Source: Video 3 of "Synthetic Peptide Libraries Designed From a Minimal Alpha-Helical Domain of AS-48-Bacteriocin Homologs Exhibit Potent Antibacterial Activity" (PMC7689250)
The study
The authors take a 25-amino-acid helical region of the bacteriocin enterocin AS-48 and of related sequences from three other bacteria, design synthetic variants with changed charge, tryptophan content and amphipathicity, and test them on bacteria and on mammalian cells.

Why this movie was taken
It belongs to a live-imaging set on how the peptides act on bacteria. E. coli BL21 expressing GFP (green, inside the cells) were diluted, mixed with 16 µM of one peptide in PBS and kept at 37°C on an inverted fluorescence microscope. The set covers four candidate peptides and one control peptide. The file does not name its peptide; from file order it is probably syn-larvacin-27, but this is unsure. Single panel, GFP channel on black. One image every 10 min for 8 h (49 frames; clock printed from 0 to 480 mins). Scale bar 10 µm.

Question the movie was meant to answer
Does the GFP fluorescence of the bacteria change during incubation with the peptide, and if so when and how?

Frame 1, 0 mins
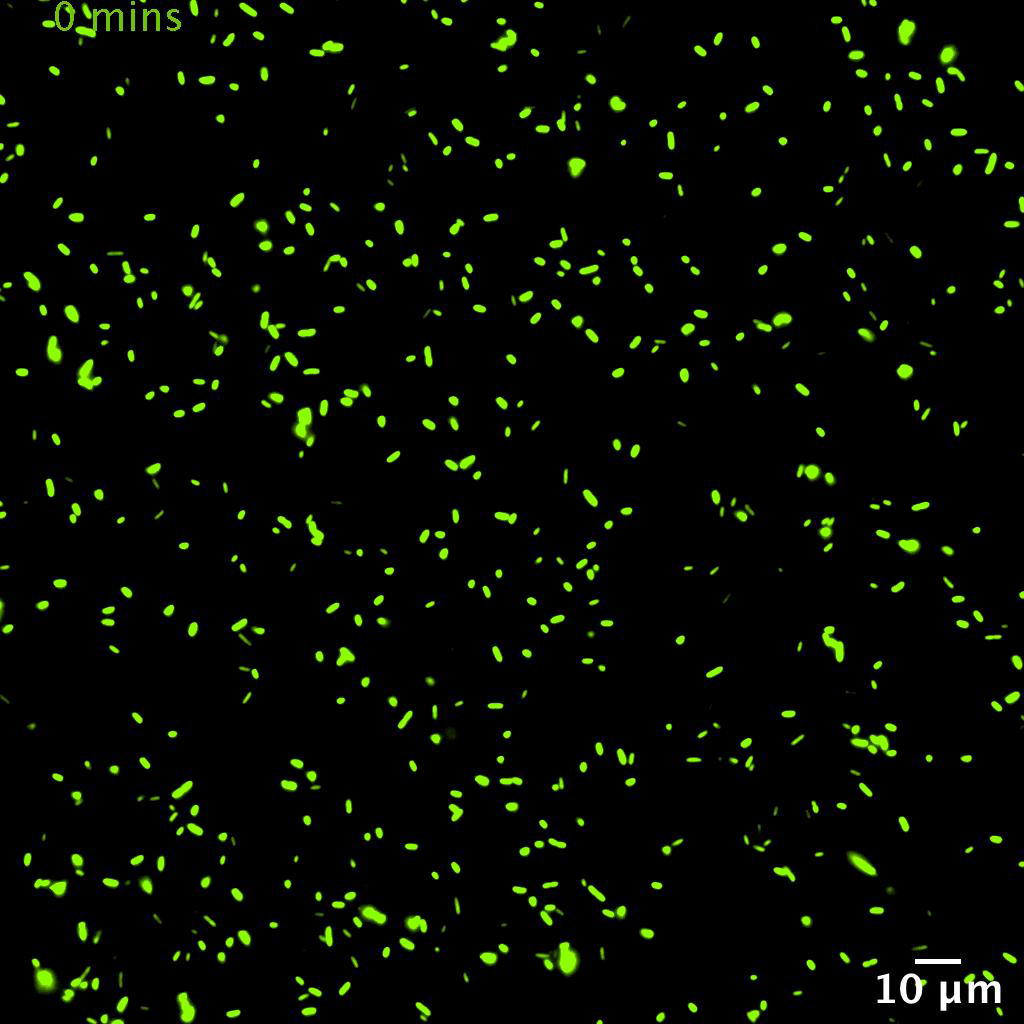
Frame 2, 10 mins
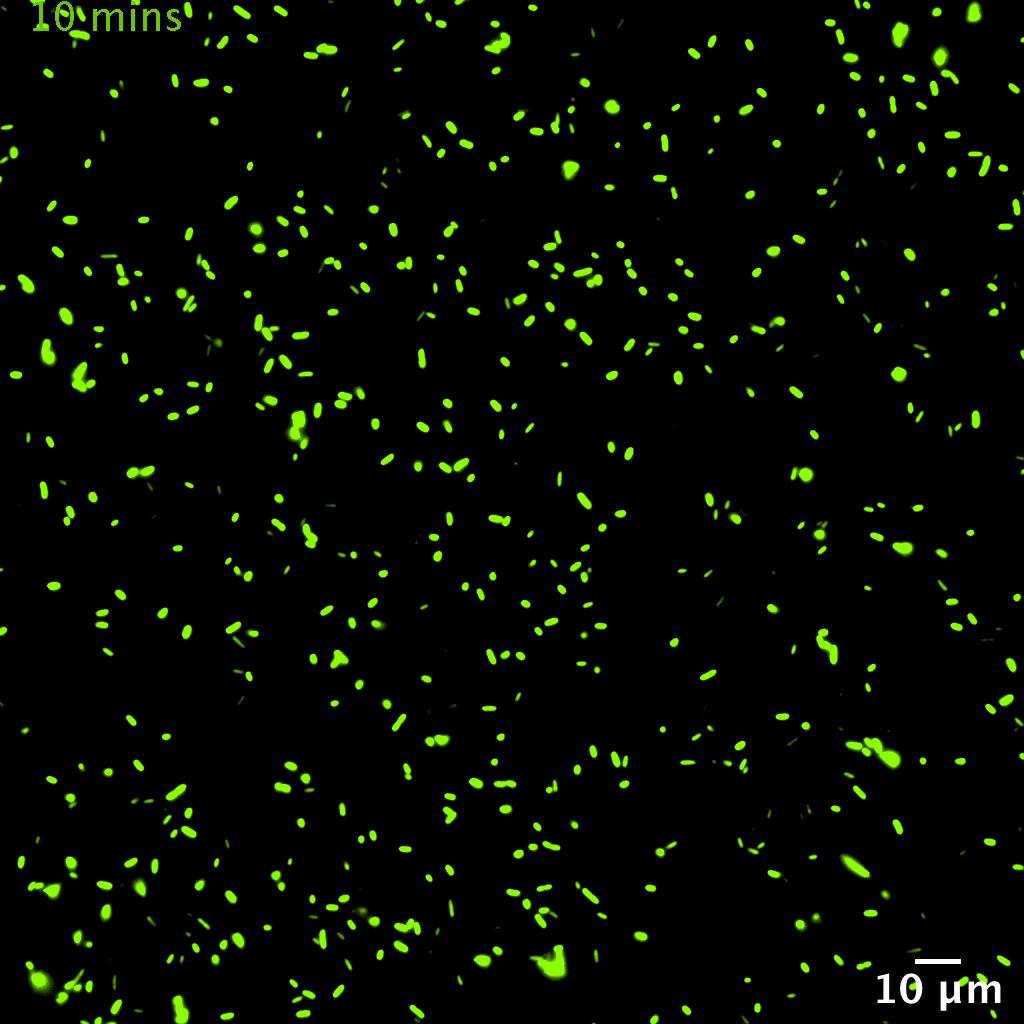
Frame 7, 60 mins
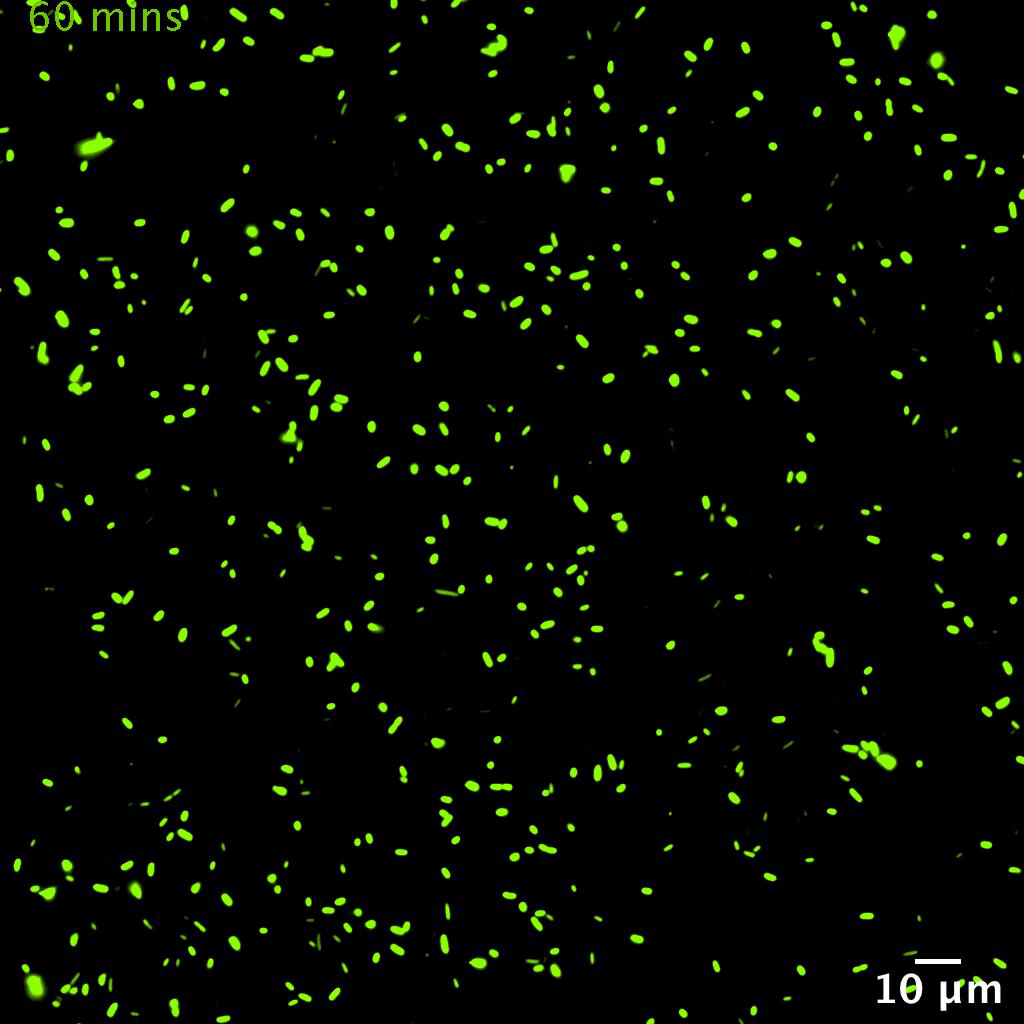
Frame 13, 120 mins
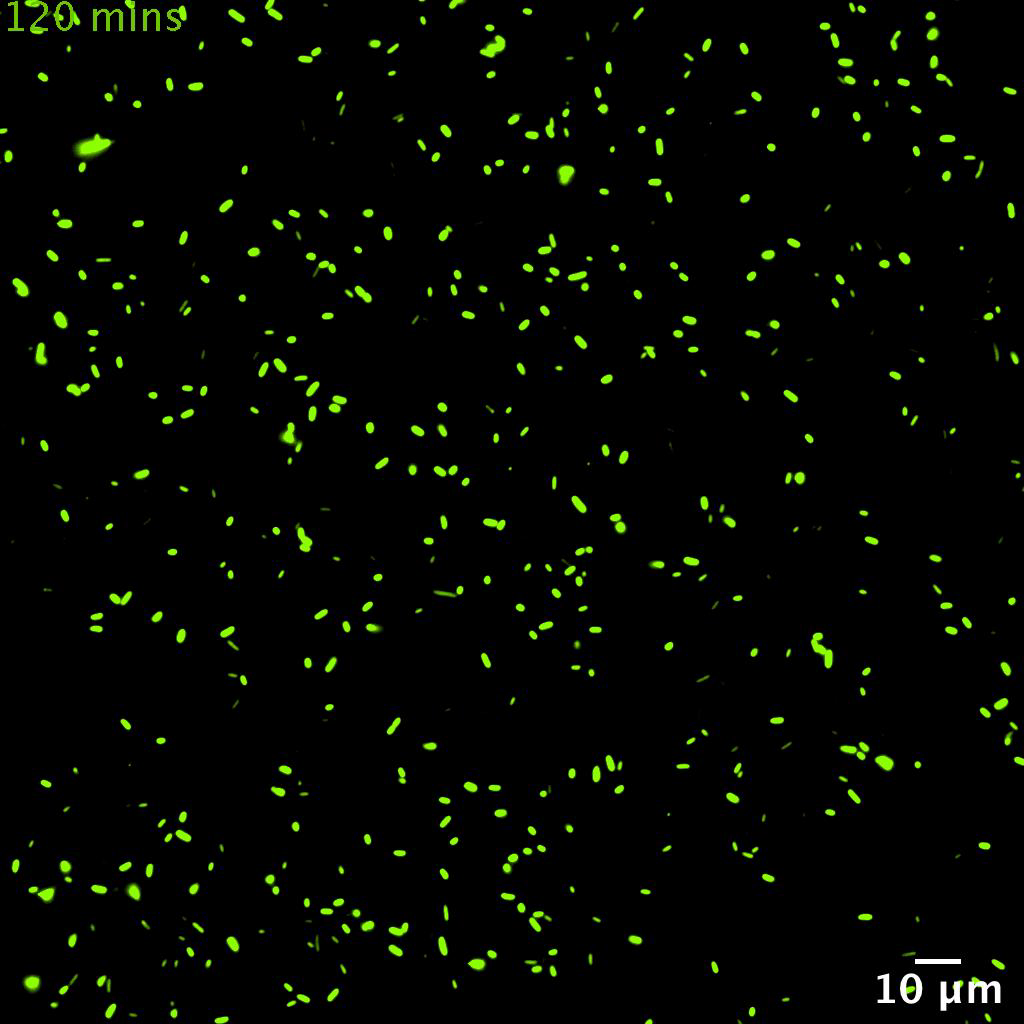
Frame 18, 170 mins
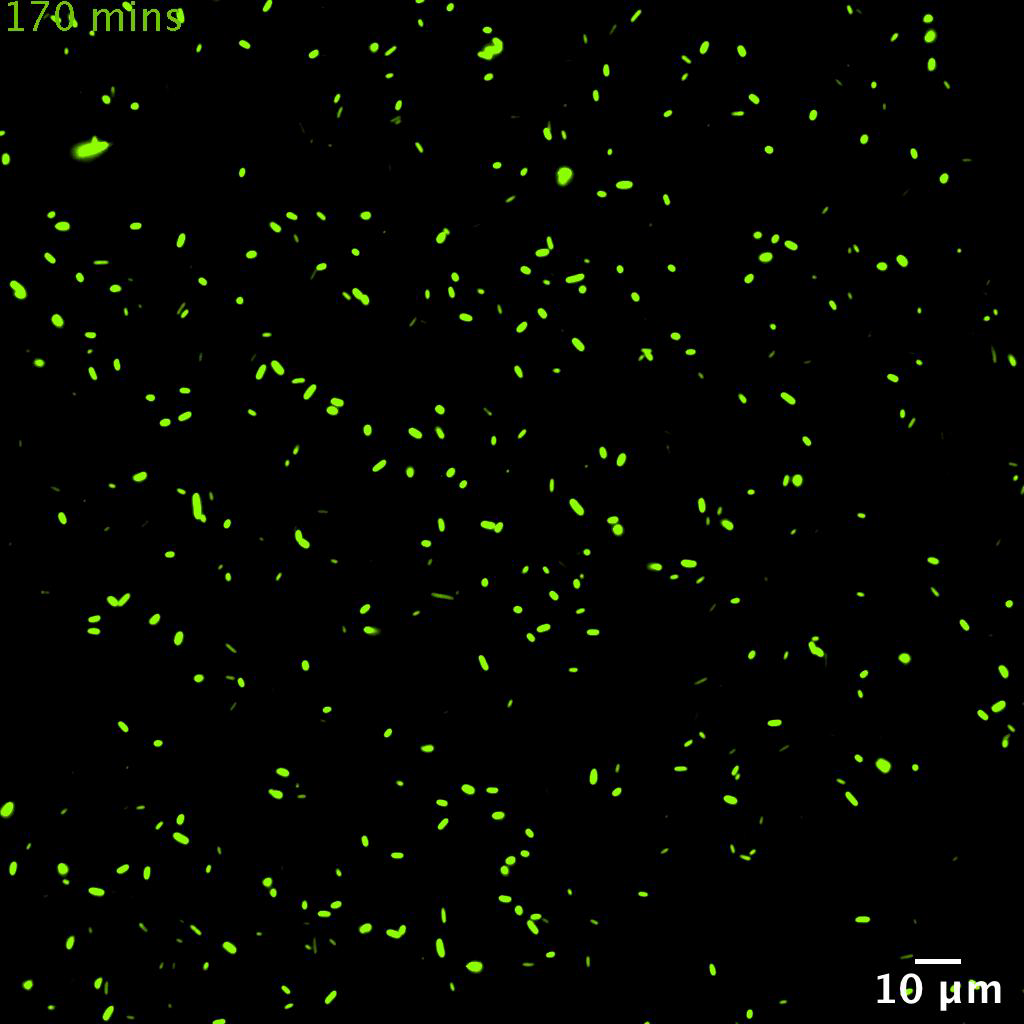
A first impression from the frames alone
The loss rate is not monotonic: an early burst, a quiet hour, a delayed wave peaking at 180-190 mins, then a slow tail. Seen (counts from the notes): about 8-9% of bright cells are lost or sharply dimmed per gap in the first 20 mins, 1-2% per gap from 60 to 120 mins, 5-8% from 120 mins, about 11% at 180-190 mins, then about 2-3% after 240 mins. Depletion of fragile cells alone predicts a steadily falling rate, and a simple common-rate breach predicts a constant one. A second rise after a quiet hour suggests either two subpopulations (already weak cells, then cells needing accumulated damage) or a delayed threshold such as energy exhaustion in PBS followed by envelope failure. Much of the wave is traceless, so a delayed loss of adhesion is a serious alternative. The mechanism is inference.

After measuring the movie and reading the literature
Treated bacteria vanish in a delayed wave
In one recording of fluorescent bacteria mixed with a killing peptide, few cells were lost during the second hour, then losses rose about fourfold to a peak near three hours, but 170 of 190 lost cells vanished outright, so whether they emptied or came off the glass is untested.

The cause of this wave could not be tested: no DIC, no peptide-free or control movie, and no replicate field was available. What follows describes one field.

The curve itself is real. Tracking each bright bacterium, loss per ten-minute gap is 7.6% in the first 20 minutes (66 of 873 cell-gaps), 1.9% between 60 and 120 minutes (44 of 2335), 7.9% between 160 and 200 minutes (84 of 1070), and 1.3% after five hours (29 of 2160). The peak gap is 180-190 minutes, 27 of 263 cells. None of 5,000 simulations of a never-rising rate matches the rise. It appears at five of five display thresholds and in nine of nine regions, and does not follow stage shifts. The early burst is less secure: net counts at the two lowest thresholds lack it, the field jumps in the first gap, and new cells are arriving.

The meaning of the wave is open. Of 190 losses between 120 and 240 minutes, 170 are disappearances. Dimming in place, the visible form of leakage, has no supported second rise, although only 20 such events were counted. Removing traceless losses therefore removes the wave, one of the reader's own refutation tests for an envelope wave. But the display clips black to zero, so an emptied ghost could look like bare glass.

Sudden emptying is favoured by the few re-landing bright cells, the absence of population-wide loosening and published behaviour of LL-37. Faint residue at 11% of sites is weak evidence because my empty sites were not matched for neighbours. Detachment is favoured by the traceless sites, by greater motion of cells just before loss, and by slightly clustered co-loss. I put emptying at 45%, detachment at 40%, a mixture at 10% and artefact at 5%.

None of three movies with other peptides shows a late wave: two fall steeply and one is nearly constant, and the fastest has too few cells left to tell. They are neither replicates nor controls. The control is seen only in Figure 5A, where cells increase.

The paper reports only a fall in fluorescence, read as GFP leakage; Figure 5C shows four time points of this field, which cannot reveal the peak. Its PI data at one hour show a minority of bright cells at 16 uM, in saline at room temperature.

Delayed, scattered, abrupt breach of single cells by peptides is known, for LL-37 within an hour. What remains new is this three-part curve in one field. The DIC images recorded alongside could decide: dark bodies at vanished sites would mean emptying, bare glass detachment.

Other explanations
1) Delayed detachment, dead or alive (about 40%). For: 170 of 190 losses traceless; over the 30 min before loss vanishing cells wobble more than survivors (0.16 against 0.11 px median, p 1e-15, 167 against 2404), mostly in the last step (0.215 against 0.157 px; >0.6 px in 12% against 2% of cells; rotation >5 degrees in 18% against 9%); co-loss within 60 px 24 pairs against 15.7 expected, SD 4.0 (about 2 SD). Against: flat population jitter, few re-landings, 9 of 9 regions affected; shrinkage can also shift a centroid. The pre-loss motion also occurs in Video 2, so it does not explain the wave's timing.
2) A mixture, for instance breached cells then letting go (about 10%).
3) Bleaching, threshold, focus or stage artefact making the wave (about 5%). Against: 5 of 5 thresholds; loss by 240 min 46, 64, 54, 57% from dimmest to brightest quartile; no shift correlation.
Triggers, overlapping with all of these and untested: peptide damage, light dose, PBS starvation. The control in Figure 5A gains cells over 8 h, which argues against light or starvation alone.
Two inborn subpopulations against accumulated damage: one curve cannot separate them.

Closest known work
Nearest, PMC5509375 (passages opened): LL-37 on single E. coli; periplasmic GFP loss starts at 2-50 min and completes in 2-3 min, cytoplasmic breach in nearly all cells within 1 h. Same: abrupt loss with scattered onset. Differs: under 1 h, growing cells, periplasmic GFP, no second rise. Left as new here: only the three-part loss curve with its peak near 3 h, in one field, cause untested.
PMC13628624 (passages opened): E. coli in PBS under photodynamic treatment, PI onset broadly spread (middle half about 23-136 min). Light-driven, agarose pad.
PMC6298785 (passages opened): LL37 uptake spread over about 30 min, two subpopulations; growth medium, uptake not GFP loss.
PMC4604555 (passages opened): E. coli leave a polymer surface in the first hours, fewer in hour 2 than hour 1; no delayed peak.
PMC9431230 and PMC9927147, passages opened: single-cell killing; no comparable curve in the passages read.
PMC11292251, PMC12415194: search listing only.

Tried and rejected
Threshold crossing by bleaching as the source of the wave. Stage jumps, repeated frames. One region or front. Population-wide loosening beforehand. Track failures (sites re-detected within 3 frames excluded). A wave in in-place dimming: none supported, 20 events in 120-240 min. A late wave in the other peptides: none, Video 1 underpowered. Residue at lost sites as proof of ghosts: withdrawn as proof, since control sites were not matched for neighbours. A check was a syntax error, rerun as a check.

